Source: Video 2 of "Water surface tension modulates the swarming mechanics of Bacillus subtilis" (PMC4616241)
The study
The authors grow B. subtilis colonies on soft agar plates and test what governs how they swarm, comparing two wild strains (F29-3 and 3610) and mutants lacking flagella or the biosurfactant surfactin.

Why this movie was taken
It is part of the basic description of swarming by the wild-type strain F29-3, at a later stage than Movie 1 (3 h). It shows part of one colony about 12 h after inoculation, cultured at 37°C, most likely on 8.5 ml LB with 0.4% agar (the plate used for most F29-3 work; not restated in this caption). Single panel, no fluorescent marker or added treatment mentioned; probably recorded with a stereomicroscope and CCD camera, as for Movie 1. Printed labels: BA, bacterial aggregates; LNB, a layer of bacteria inside the colony (it appears in the last frame but not the first). Frame interval, playback speed, magnification and scale bar are not given.

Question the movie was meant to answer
Do bacteria move at this stage, in which parts of the colony, and in what directions?

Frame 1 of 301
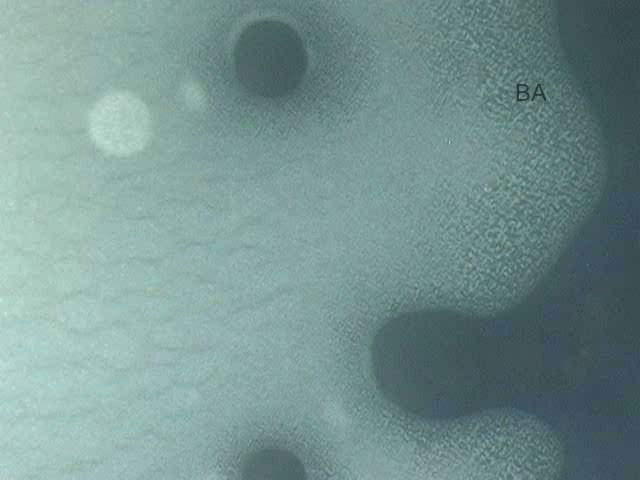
This is the margin of a *Bacillus subtilis* F29-3 colony about 12 h into swarming, a thin wet film of cells spreading over soft agar. From other work, swarming cells move in groups using rotating flagella, while secreted surfactin lowers surface tension and lets the film wet new ground; growth behind the front supplies more cells. The movie asks whether cells still move at this age, and where and in which directions.

The unlabelled cells are visible because dense populations scatter light, so brightness roughly reports how many are stacked up. The colony advances as rounded lobes, with a bay of bare agar between two of them. Near the front, cells are gathered into a grainy mesh of aggregates (BA) separated by thinner gaps, bordered by a narrow, smoother rim that is probably mostly fluid with few cells. Farther inside, the cells form a denser, nearly continuous layer crossed by fine wavy lines, possibly furrows or flow boundaries. Finer graininess also surrounds the bay and the round, apparently cell-free gaps, so aggregates seem to appear wherever the layer thins toward open surface. Those gaps may be agar enclosed when lobes merged. The bright round patch is probably a local thickening of cells. A still cannot show movement, so motility remains to be tested.

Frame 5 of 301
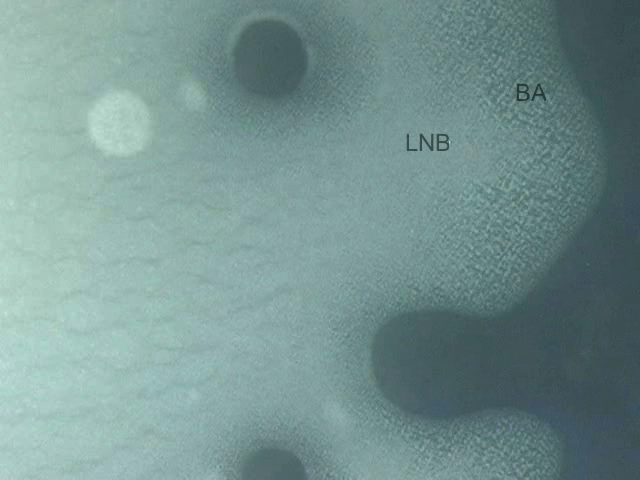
The bacteria at the front are already on the move: the aggregates (BA) rearrange within a few frames, with individual clumps and gaps of the mesh in the advancing lobe changing shape and place so quickly that few can be matched from start to end. The lobe outline, bay and round gaps hold still, so the cells are reshuffling within the film while the colony gains no visible ground. I see no shared drift of the mesh. This favours many small groups swimming in different directions, probably driven by flagella, over one bulk flow of liquid, though video compression may exaggerate the finest changes.

The label LNB now marks the smoother layer behind the aggregates. In the companion 3 h movie the authors describe a layer of nonmotile bacteria that floats and covers most of the colony, so LNB probably names that layer, here perhaps including the whole dense interior. It shows no clear rearrangement, as a nonmotile layer should, but cells packed this evenly offer little contrast to follow. Farther inside, the wavy lines and bright patch stay in place.

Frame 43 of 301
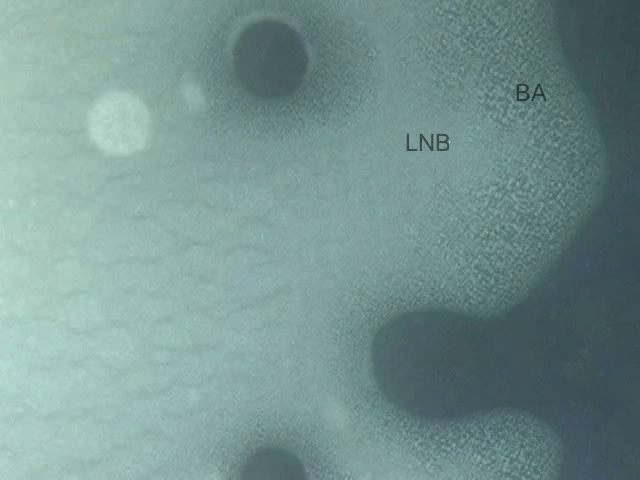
The bacteria keep churning inside a colony margin that barely moves. The aggregates (BA) keep reorganizing throughout the interval, so the mesh near the front is new in detail, yet its coarseness and the width of the zone stay about the same. This looks like a steady state in which clumps form, break up or exchange cells at balanced rates. The mesh still shows no common outward drift, so the motion looks like local mixing rather than a stream toward the edge.

The lobe outline, bay and round gaps show no clear displacement, so vigorous motility does not translate directly into quick expansion. Probably the edge of the liquid film confines the cells, and advance waits on surfactin-aided wetting, water drawn from the agar and growth.

Farther inside, the wavy lines keep the same positions and shapes; short segments only look fainter or sharper as recorded detail comes and goes. They therefore behave as fixed furrows in a surface that is not flowing. Around the LNB label the layer shows at most a faint, fine flicker, far weaker than at the front, which could come from cells moving within or beneath it.

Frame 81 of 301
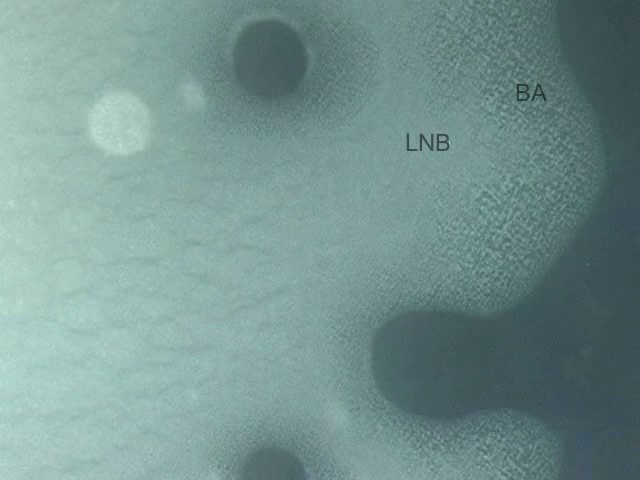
The bacteria at the front stay motile without gaining visible ground, so the churning steady state holds. The aggregates (BA) keep turning over in the main lobe and in the smaller lobe across the bay, which suggests that this motility belongs to the colony margin generally rather than to one active patch. Clumps rearrange up to the smooth rim, but the rim does not move outward, consistent with a liquid edge that the swimming groups cannot push forward at this timescale.

The boundary between the mesh and the LNB also stays in roughly the same place, even though the clumps beside it are replaced. Local conditions such as cell density or film depth therefore probably decide where aggregates are visible, while individual cells may pass between the two zones; the frames cannot show that exchange.

Deeper in, the wavy lines are still the same lines in the same places, so the surface of the dense layer stays put while the margin churns. That contrast fits a nonmotile layer over the interior, although cells could still be moving underneath it.

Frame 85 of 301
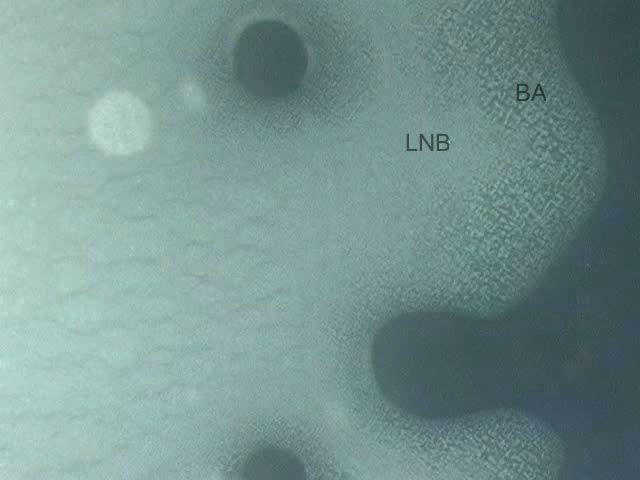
The bacteria in the aggregates (BA) go on reshuffling within a stationary margin. From one frame to the next, about half of the bright clumps in the main lobe can still be recognised, but over the four frames the mesh is almost entirely replaced, so it renews itself in a few frame intervals. Groups of flagellated cells that meet, merge and separate would produce this. Because clumps shift by less than their own spacing between frames, their direction can be judged: over the last step, those that move go toward all sides, with no bias toward the rim. This supports many small groups moving independently rather than one coherent flow, although some shifts may be clumps forming and dissolving rather than travelling.

The aggregates stay coarse in the body of the lobe and finer around the bay's inner end, where the turnover is also weaker, which suggests that local film depth or cell density sets how large and visible the clumps are. The lobe edges, bay, round gaps and inner wavy lines do not shift, and the LNB shows no clear rearrangement.

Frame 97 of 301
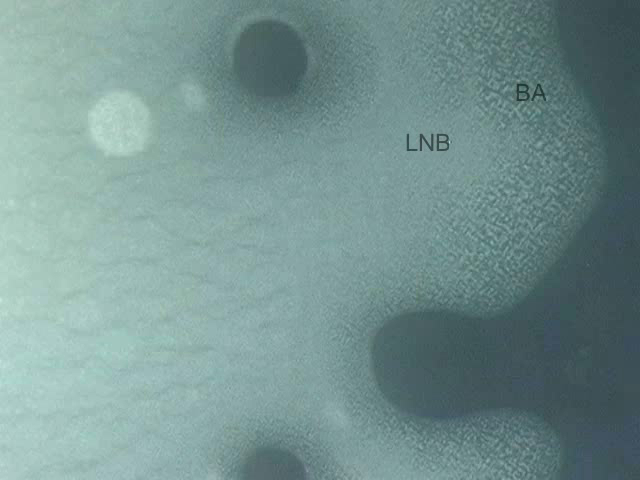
The bacteria at the front go on mixing while the dense inner layer stays still. Between the two frames the wavy lines inside the colony keep their positions and courses, as do the round gaps, bright patch and bay. Many lines look different at the end because faint detail is refreshed by the video compression, but the same lines are there. They are therefore probably fixed furrows or folds in a cohesive surface layer, rather than boundaries between moving streams of cells. In other *B. subtilis* swarms, nonmotile, multilayered cells occupy the centre while a highly active monolayer swarms at the front [PMC9200279]; this colony shows a similar division between a still interior and a moving edge.

The aggregates (BA) go on turning over in both lobes without moving the rim. Around the LNB label only a faint, fine flicker remains, intermediate between the churning front and the still interior, so some cells may move within or under the layer there.

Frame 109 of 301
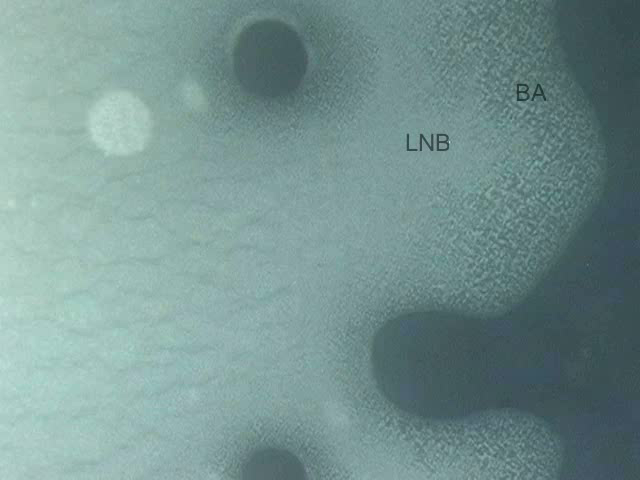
The bacteria of the front keep mixing, and the surface of the dense inner layer again does not move. The wavy lines hold their places alongside the round gaps and bright patch, and only their faintest stretches look different when compressed detail refreshes in the last frame. Lines that stay put beside so active a margin are hard to explain as moving streams, and fit furrows in a layer of nonmotile cells better. They still run mostly toward the front rather than along it. That orientation could record how the film spread or how the layer was compressed as it grew, but nothing here tests this.

The aggregates (BA) continue to turn over on both sides of the bay without closing it or shifting the rim, so motility still yields no visible expansion. The LNB around its label shows no flow of any visible feature.

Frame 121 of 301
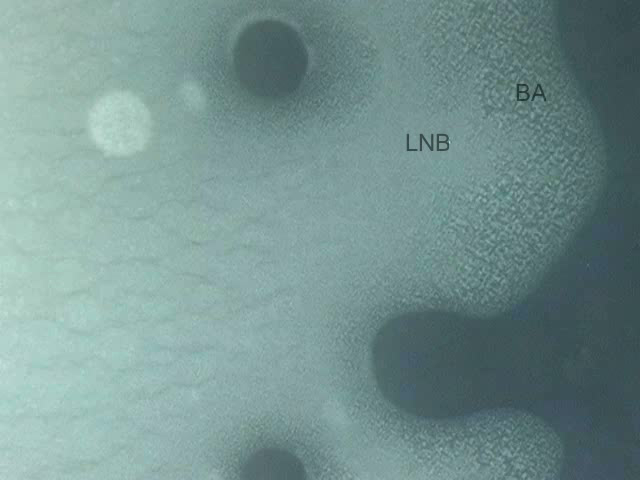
The cells at the margin keep moving, while the dense inner layer keeps the same surface pattern. Farthest from the front the wavy lines curve and join into a loose net around rounded patches; this is the fixed layout of the furrows, seen a little more clearly here, and not a new arrangement. A net of shallow folds enclosing smoother patches is what a thin, cohesive layer of cells might form if it were gently compressed, though the movie cannot show how it arose.

The aggregates (BA) keep renewing their mesh on both sides of the bay, with the same grading from coarse in the lobe to finer toward the bay's inner end. The bay and round gaps stay open at unchanged size even though motile cells lie close beside them: a weaker churning surrounds each gap. Their borders are therefore probably pinned by the liquid edge, as at the outer rim. The LNB shows no motion that can be followed.

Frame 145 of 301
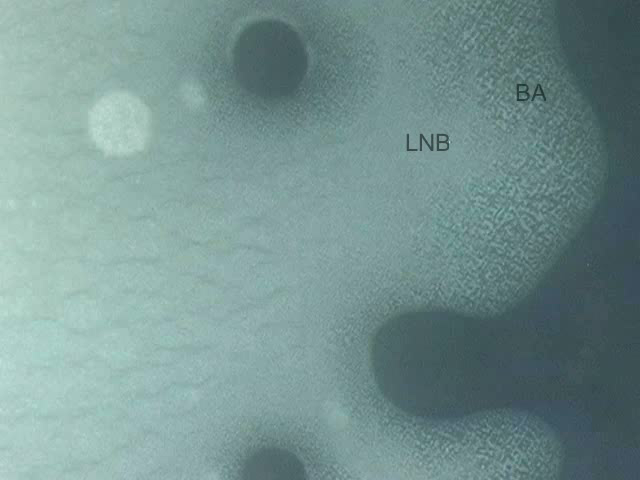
The cells at the margin go on mixing, and the dense inner layer still holds its fixed furrows. The shorter, more separate look of the wavy lines reflects faint links dropping out of the compressed picture; the lines that remain lie where they lay before. The interior surface therefore shows no sign of cells making and losing contact along shifting boundaries.

The bright round patch keeps both its outline and its inner texture, like the layer around it. If it is a thickening of cells, as I suggested, it belongs to the same still population; a feature of the agar or a reflection would also fit.

The aggregates (BA) keep renewing their mesh on both sides of the bay, whose borders do not move. The clumps that can be followed over the last step shift toward all sides in similar numbers, so this is local mixing in every direction without visible expansion.

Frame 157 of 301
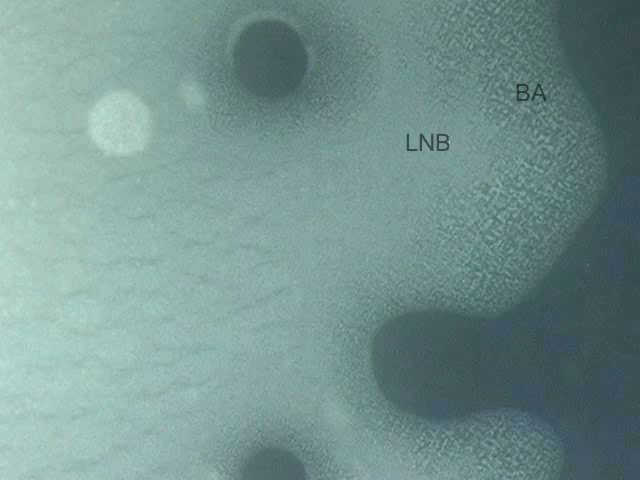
The bacteria in the aggregates (BA) keep replacing their clumps on both sides of the bay, while the rim and bay borders stay put. The cells are therefore still spending their motility on internal mixing, with no measurable advance. In *B. subtilis* suspensions packed to swarm-like density, swimming cells form swirling vortices [PMC5296600]; crowded swimmers in the lobes probably gather and scatter in a similar way, though cells themselves are too small to follow here.

The dense inner layer does not take part. Fine, branching wavy lines look clearer beside and below the bright patch at the end, where detail had been smoothed away, but they are the same fixed lines as before. The interior surface therefore still behaves as a cohesive, nonmotile layer.

The smooth band around the LNB label flickers faintly and shows no flow.

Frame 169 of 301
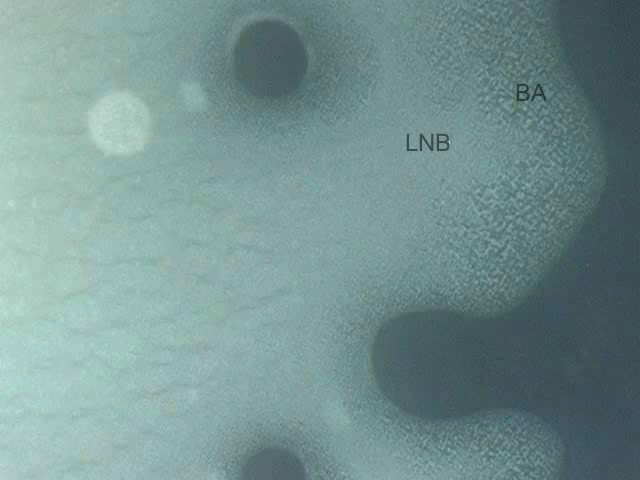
The bacteria in the aggregates (BA) keep turning over, while the dense inner layer stays unchanged. The longer wavy lines between the bright patch and the bay lie exactly where they were, and only the finer branches fade or sharpen with the picture quality. A pattern that outlasts so many renewals of the mesh at the front is unlikely to be made by moving groups of cells; fixed furrows in a still surface layer fit better.

In the main lobe, the clumps look somewhat coarser and more distinct by the end. That sharpening comes mostly in the last frame and their typical size does not change, so I would not read it as cells gathering into larger groups.

The rim, bay and round gaps hold their borders, so the margin still mixes without advancing. The LNB around its label shows no feature that moves.

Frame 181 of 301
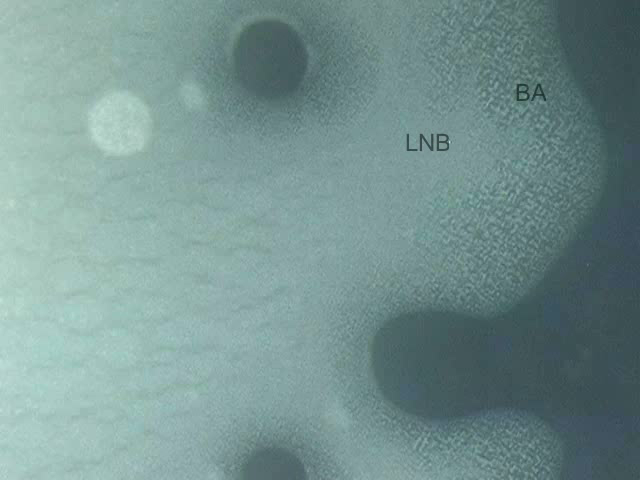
The bacteria stay in the same churning steady state at the front, with no sign of slowing. The mesh of aggregates (BA) beside the bay is new in detail but again coarse in the main lobe. Its sharpness rose and fell during the interval without a trend, which supports treating the apparent coarsening in my last note as an imaging effect and not as cells gathering into larger groups. Clumps that can be followed over the last step shift about equally often toward each side, so no net stream toward or away from the rim appears.

In the inner layer, the wavy lines keep their places, and the short segments below the bright patch and toward the bay are faint parts of the same pattern. The preferred orientation toward the front is simply that of fixed furrows, and may preserve how the layer formed as the colony spread.

The rim, bay and round gaps have not moved, and the LNB shows no visible flow.

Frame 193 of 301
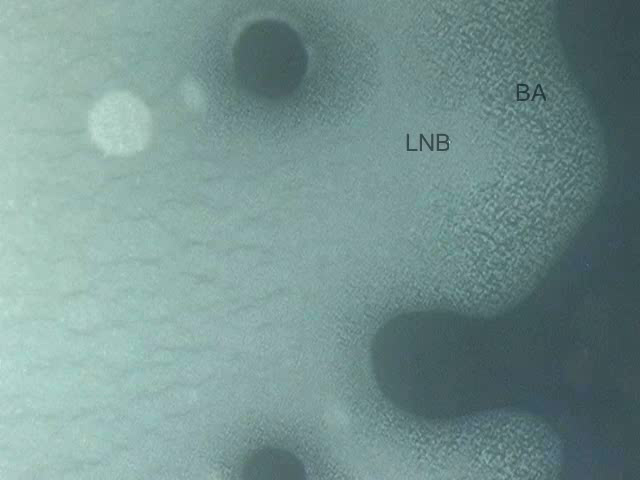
The bacteria continue mixing in place in the aggregates (BA), with no net advance. Beside the bay, the mesh of clumps is replaced repeatedly through the interval, while the edges of both lobes stay where they were. The inner limit of the coarse clumps looks slightly ragged and shifts a little from frame to frame, but it does not move steadily, so the aggregates are neither invading the LNB nor retreating from it.

In the inner layer, the wavy lines are unchanged. Both end frames show faint detail about equally well, and the branching segments below the bright patch match between them once the grain of the picture is allowed for. The surface there is therefore still, even though moving cells border it and surround the round gaps. A nonmotile layer over the interior explains this best; motile cells hidden beneath it cannot be ruled out.

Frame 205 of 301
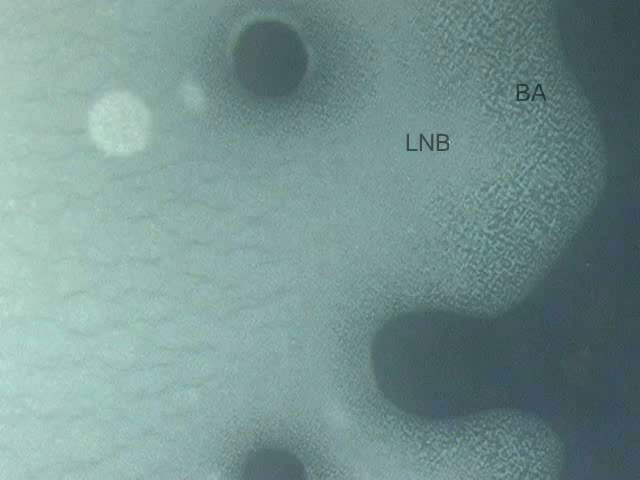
The bacteria at the margin keep mixing in place, and the colony still gains no visible ground. In the aggregates (BA), the cells replace the mesh again in both lobes. The clumps stay coarsest within the main lobe and finer toward the bay, with no lasting change in the width of their zone. Clumps followed over the last step again shift to all sides. Sustaining this churn takes energy, so the cells at the margin are probably still well supplied with nutrients and oxygen, as expected in a thin film at fresh agar, though neither is measured here.

In the dense inner layer, the wavy lines look shorter and fainter, especially below the bright patch, but their places are unchanged and the fading arrives with the refreshed last frame. It does not mean that cells there are slowing or spreading more evenly; the surface was already still. The LNB around its label shows no flow.

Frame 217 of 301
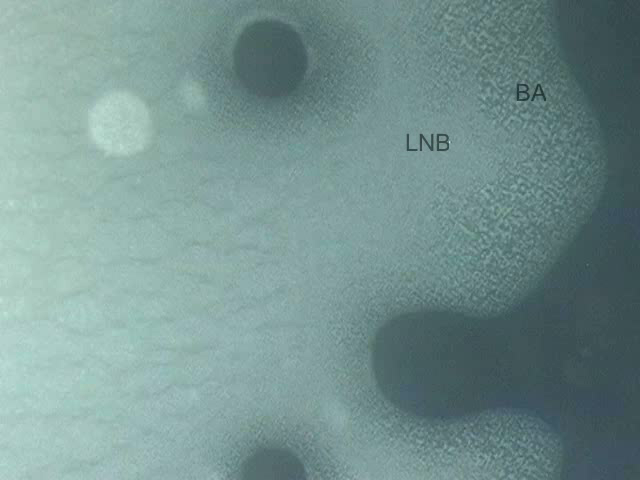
The cells of the margin keep churning beside an interior whose surface pattern does not change. The wavy lines look longer and better joined at the end, with branching chains between the bright patch and the bay and curves around rounded patches farther from the front. These are the fixed furrows showing more of their faint links, so the net has not formed anew and the shorter lines of my last note were not a sign of slowing. The persistence fits folds in a cohesive layer of nonmotile cells better than boundaries between groups that meet and separate.

The aggregates (BA) keep replacing their mesh on both sides of the bay, without a lasting change in clump size or zone width. The rim, bay and round gaps hold their borders, so mixing still brings no visible expansion. The LNB around its label shows no feature that travels.

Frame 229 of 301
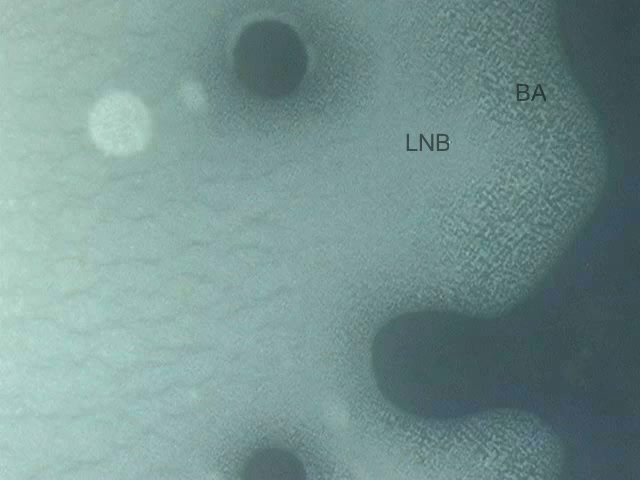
The bacteria at the front continue mixing in place, and the dense inner layer still does not rearrange. Between the bright patch and the bay the wavy lines look shorter and more separate, but they occupy the same places, and the change comes with the refreshed last frame. Linked and separate views therefore alternate with picture quality and not with the behaviour of the cells. A layer that keeps its furrows like this is probably cohesive, held by neighbouring cells or matrix, although no deepening of the folds is visible over this movie.

The aggregates (BA) renew their mesh on both sides of the bay. Some clumps in the main lobe look elongated and slanted, but this varies from frame to frame and may be partly compression, so I would not infer a shared swimming direction. The rim, bay and round gaps hold their borders, and the LNB shows no visible flow.

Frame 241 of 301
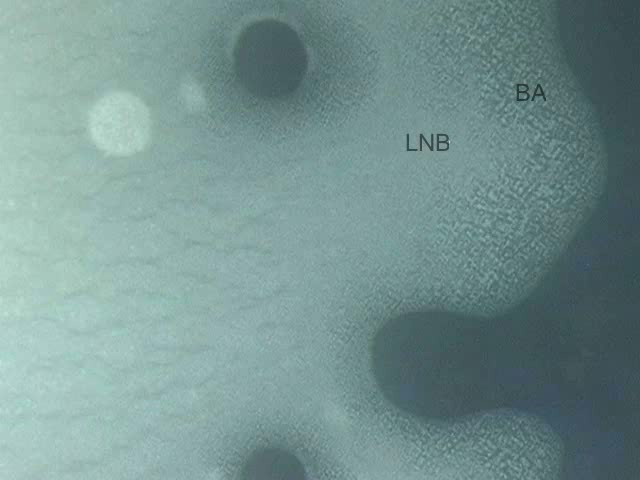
The bacteria at the margin keep mixing in place, and neither the moving front nor the still interior shows a lasting change. In the aggregates (BA), the cells replace the mesh throughout the interval. The slanted, elongated clumps of the last note have given way to rounder ones with no obvious common tilt, which supports not reading that slant as a shared swimming direction.

In the dense inner layer, the wavy lines are the same as before. Several scalloped segments between the bright patch and the bay show more clearly in the last, refreshed frame and only partly join up, but none has moved. They fit fixed furrows in a nonmotile surface layer.

The rim, bay and round gaps hold their borders, so the liquid edge probably still confines the motile cells. The LNB around its label shows only a faint flicker, so movement within or beneath it remains possible but unproven.

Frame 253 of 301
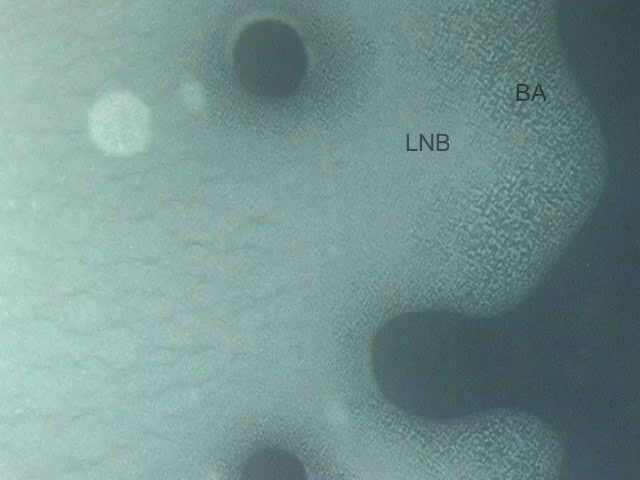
The bacteria at the margin keep mixing in place, with no sign of slowing or spreading. In the aggregates (BA), the cells renew the mesh throughout the interval in both lobes. Coarse clumps begin slightly nearer the rim in the main lobe at the end, but this inner limit wavers from frame to frame, so I would not read it as the LNB expanding into the aggregates.

In the dense inner layer, the short scalloped segments between the bright patch and the bay stay in their places, some joined and some separate, still running mostly toward the front. The interior surface has now kept one pattern through very many renewals of the mesh, which is strong evidence that its cells are not flowing with the aggregates.

The rim, bay and round gaps hold their borders, and the LNB shows no visible flow.

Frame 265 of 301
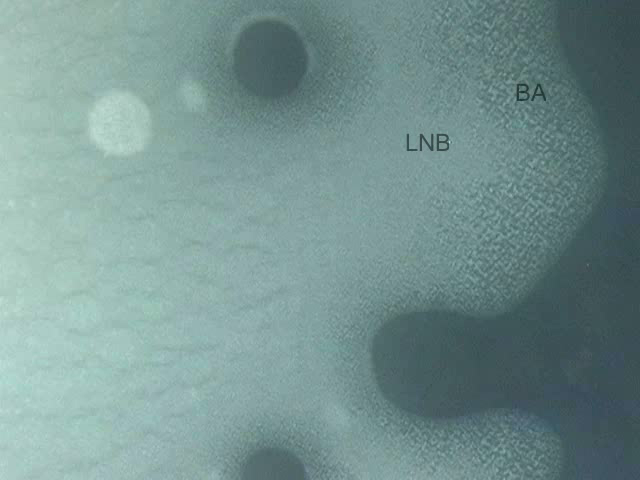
The bacteria at the margin keep mixing in place, and nothing suggests that their activity is changing. In the aggregates (BA), the cells replace the mesh throughout the interval in both lobes, while the coarse zone keeps roughly its width and the finer graininess persists around the bay's inner end. At the end, many clumps in the main lobe look narrow and cross-hatched, but a pattern this regular is probably partly compression, so it does not show cells aligning along two directions.

In the dense inner layer, fewer of the wavy lines appear to join up in the last, refreshed frame, yet the lines themselves have not moved. They remain fixed furrows running mostly toward the front, as expected if a nonmotile layer covers the interior.

The rim, bay and round gaps hold their borders, and the LNB shows no visible flow.

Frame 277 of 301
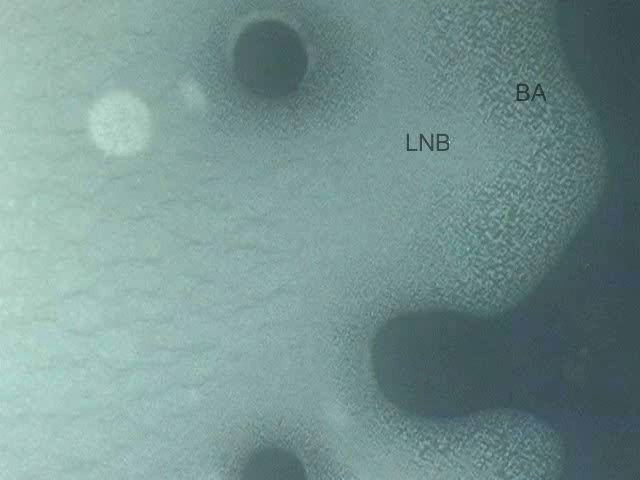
The bacteria at the margin keep mixing in place, with no sign of slowing or of the colony spreading. In the aggregates (BA), the cells replace the mesh throughout the interval on both sides of the bay. The cross-hatched look of the main lobe softens into rounder, less regular clumps and then returns with the refreshed last frame. That supports treating it as mostly compression rather than as cells aligning along two directions. The clumps that can be followed over that step shift to all sides, without a net drift toward the rim.

In the dense inner layer, more short, scalloped segments are visible below the bright patch and toward the bay, some joined into branching chains. They are parts of the same fixed furrows, resolved better here, so the interior has not changed.

The rim, bay and round gaps hold their borders, and the LNB shows no visible flow.

